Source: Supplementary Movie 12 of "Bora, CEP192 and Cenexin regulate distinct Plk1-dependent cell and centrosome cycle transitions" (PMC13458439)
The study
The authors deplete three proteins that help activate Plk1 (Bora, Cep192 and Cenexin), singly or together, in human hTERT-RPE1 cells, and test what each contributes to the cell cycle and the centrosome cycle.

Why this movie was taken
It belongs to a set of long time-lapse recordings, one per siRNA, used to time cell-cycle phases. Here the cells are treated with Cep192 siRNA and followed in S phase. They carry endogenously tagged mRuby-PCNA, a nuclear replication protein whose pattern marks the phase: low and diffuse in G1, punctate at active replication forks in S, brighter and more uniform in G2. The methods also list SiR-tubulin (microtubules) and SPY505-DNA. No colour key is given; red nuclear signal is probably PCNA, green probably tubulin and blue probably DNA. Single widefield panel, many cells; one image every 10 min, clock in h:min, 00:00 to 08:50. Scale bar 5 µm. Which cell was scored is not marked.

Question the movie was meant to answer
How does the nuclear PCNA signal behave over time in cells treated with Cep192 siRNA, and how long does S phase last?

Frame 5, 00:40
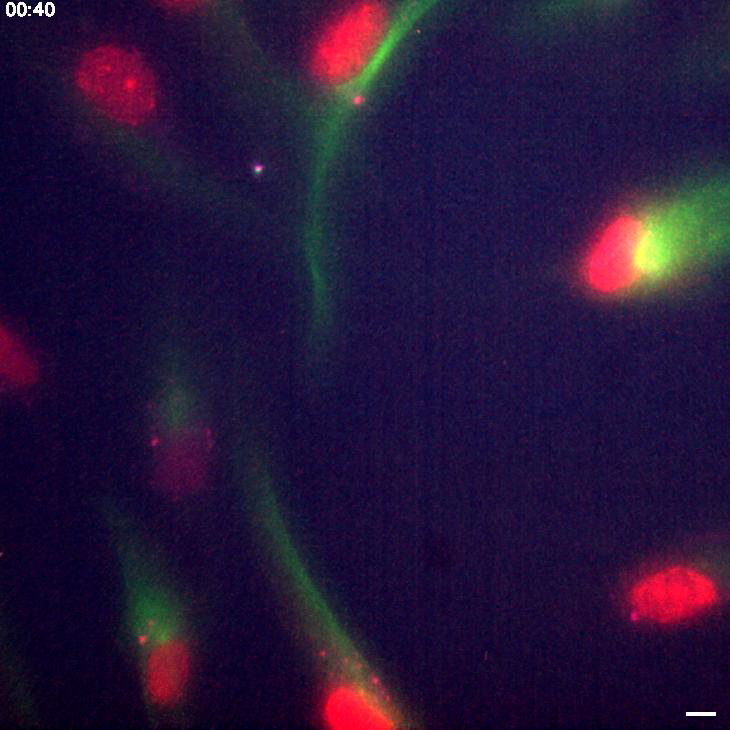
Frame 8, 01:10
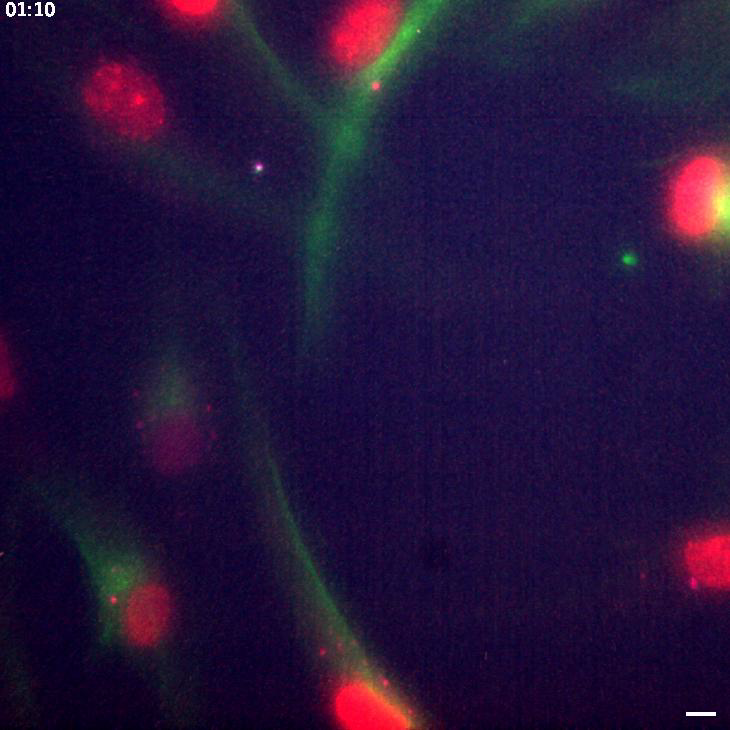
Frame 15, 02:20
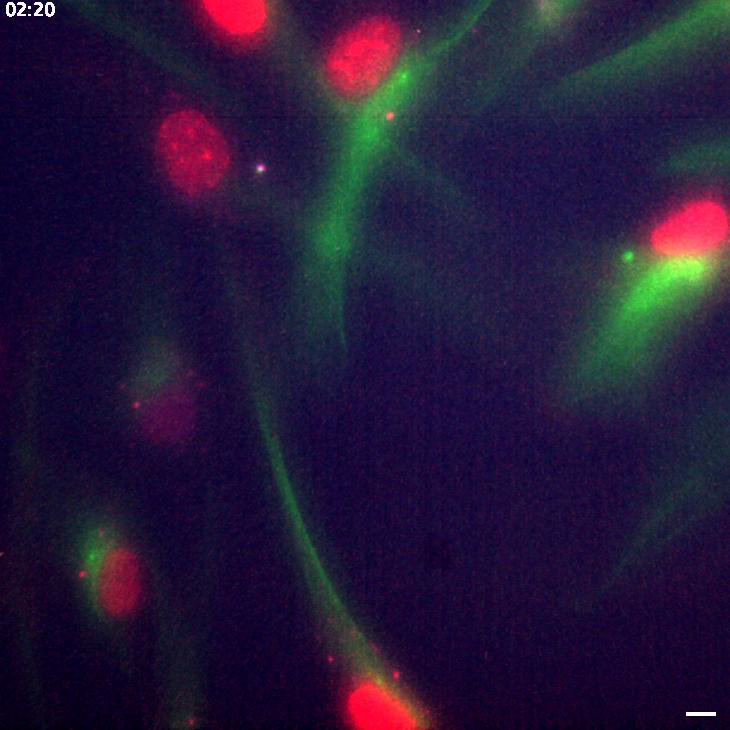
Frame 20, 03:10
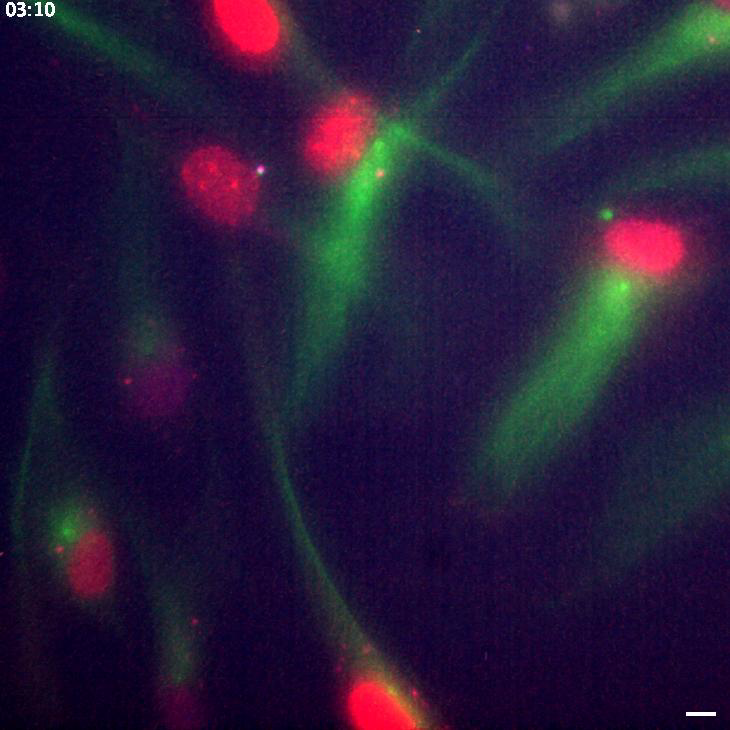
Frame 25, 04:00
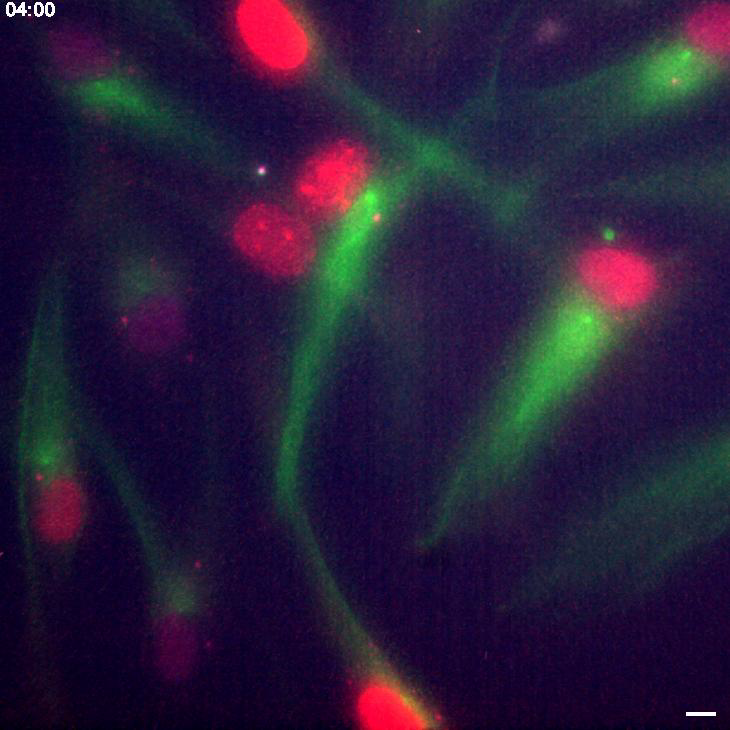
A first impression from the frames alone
PCNA spots hold one arrangement for over 6 h and turn rigidly with the nucleus. Frames: a bright spot and two main companions keep their relative positions from about 00:20 to at least 07:00. They survive nuclear turning and passage across a neighbour's body, and no new foci replace them. Established: active replication foci fade and appear elsewhere within tens of minutes to about an hour. Inference: these are probably not progressing forks. Persistent repair sites, stalled or under-replicated domains, or an arrested late-S state are candidates. The replicating upper-central nucleus in the same field shows that turnover is detectable under this imaging. Whether Cep192 loss is involved is unknown.

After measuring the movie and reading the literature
A nucleus whose PCNA spots stayed put
In one nucleus, the one the paper pictures as its example of S phase after Cep192 loss, three bright spots of the replication protein PCNA kept their places for over six hours and turned with the nucleus, whereas spots in five replicating nuclei followed for comparison were mostly replaced within four hours.

The decisive tests are missing: no DNA-synthesis pulse, no bleaching of spots, no damage stain, and no second siCep192-only S-phase movie examined. What follows is firm for one nucleus and open as to cause.

PCNA marks DNA synthesis. In normal S phase its foci stay put, dissolve and are replaced by others, from many small ones to a few large late ones. In this nucleus three bright spots hold position instead. After removing drift and rotation they are present in essentially every frame from 1 to 43, while the nucleus turns through 48 degrees and spot distances change by at most 0.34 um. Occupied sites remain occupied after six hours in 72% of cases (chance 18%). In five replicating nuclei the figure was 20-42% at four hours. So 1 of 6 nuclei behaves this way, and 1 of 4 in Cep192-depleted fields; both co-depleted nuclei and the replicating neighbour in the same field turned over.

Several results count against a strong reading. A first tracking run gave equal dwell times for target and neighbour (310 and 300 min); it lost the target and was redone. Two weakly textured nuclei without bright foci also kept their faint pattern for four hours, so a stable nuclear texture is ordinary; the bright contrast is what stands out. The spots change brightness slowly and two weak ones emerge.

The cell matters because Fig. 3B uses it as the representative siCep192 S phase, ending at 08:40. The Methods define G2 as more uniform and brighter. Here no bright late-S pattern appears, and at that endpoint the nucleus is dimmer with two spots faintly left. Since red and blue fall together near the field edge, this endpoint may be technical.

Causes: PCNA held at long-lived sites (about 40%); the authors' slow replication from few origins (about 30%), supported by their lower focus counts; a non-replicating nucleus with stable texture (about 15%); crosstalk or autofluorescence (about 8%). Fork stalling of the hydroxyurea kind is unlikely because PCNA then leaves, and the paper reports no rise in 53BP1 or gamma-H2AX foci. Widefield blur could hide fork movement within a spot.

The nearest published case is low-dose hydroxyurea, with long S phase and many small foci (PMC3447815). I found no report of a few PCNA spots holding place for six hours. Next: measure focus lifetime in the authors' 46 scored siCep192 cells and 71 controls, then pulse EdU.

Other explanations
(1) Very slow replication from few origins, each domain used for hours (the authors' reading): about 30%. For: fewer PCNA foci after siCep192 (Fig. 3F,G); spots 2 and 3 and two weak foci grow. Against: prolonged S phases in both co-depletions and siPlk1 still turn over and reach a bright late pattern. (2) Stable chromatin or nucleolar texture of a non-replicating (G1-like or G2-like) nucleus: about 15%. For: two nuclei without bright foci also keep texture for 4 h; foci never progress. Against: spot contrast is about twice theirs or more. (3) Crosstalk, autofluorescence or dense DNA: about 8%. For: spots appear in blue (z 3-5; red/blue texture correlation 0.70). Against: blue/red contrast ratio only 0.02-0.19, mostly near the 0.06-0.1 slope in the brightest PCNA nuclei. (4) Acute fork stalling as with hydroxyurea: about 3%; PCNA leaves such forks in minutes (PMC11765805). (5) Registration, focus or display artefact: about 4%.

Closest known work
Nearest: PMC3447815 (opened): HeLa PCNA chromobody. Same: individual foci do not move, and low-dose hydroxyurea gives a long S phase without the mid/late sequence and with fewer foci. Differs: control foci resolve and others appear, and the hydroxyurea pattern is numerous small foci, not three bright fixed ones. Left as new: a measured hold of the same bright PCNA sites for over 6 h, in one nucleus. PMC13458439 (source, opened): same cell, no focus lifetimes found. PMC5464964 (opened in passages): mRuby-PCNA in RPE1; uniform G1/G2, granularity rising to the end of S, PCNA lost on cell-cycle exit; no fixed foci in passages read. PMC11765805 (opened in passages): PCNA leaves hydroxyurea-stalled forks, about 17.6% remains. ATAD5 unloading papers such as PMC6914801 and PMC7229844 (not opened) and PMC7671687 on G1 53BP1 bodies (not opened): leads only.

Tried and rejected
Repeated frames: none. Fixed camera pattern or debris: excluded by rotation. Saturation: negligible. Blue coincidence as proof of DNA or autofluorescence: not accepted, close to crosstalk. First general tracker: lost the target, replaced by the checked alignment; replicating nucleus limited to frames 13-54. Its contrary dwell result is reported above. The comparison nuclei in other movies still rest on that general tracker, so their turnover may be overstated where tracking slipped (last frames of the siCep192+siCenexin track failed visibly); turnover is also plain by eye. Neighbour tracks in a check are partly failed (one began on debris, several rotated or caught cytoplasmic dots). Final dimming: the edge profile is not broader, but red and blue fall together near the field edge, so illumination and true PCNA loss cannot be separated.

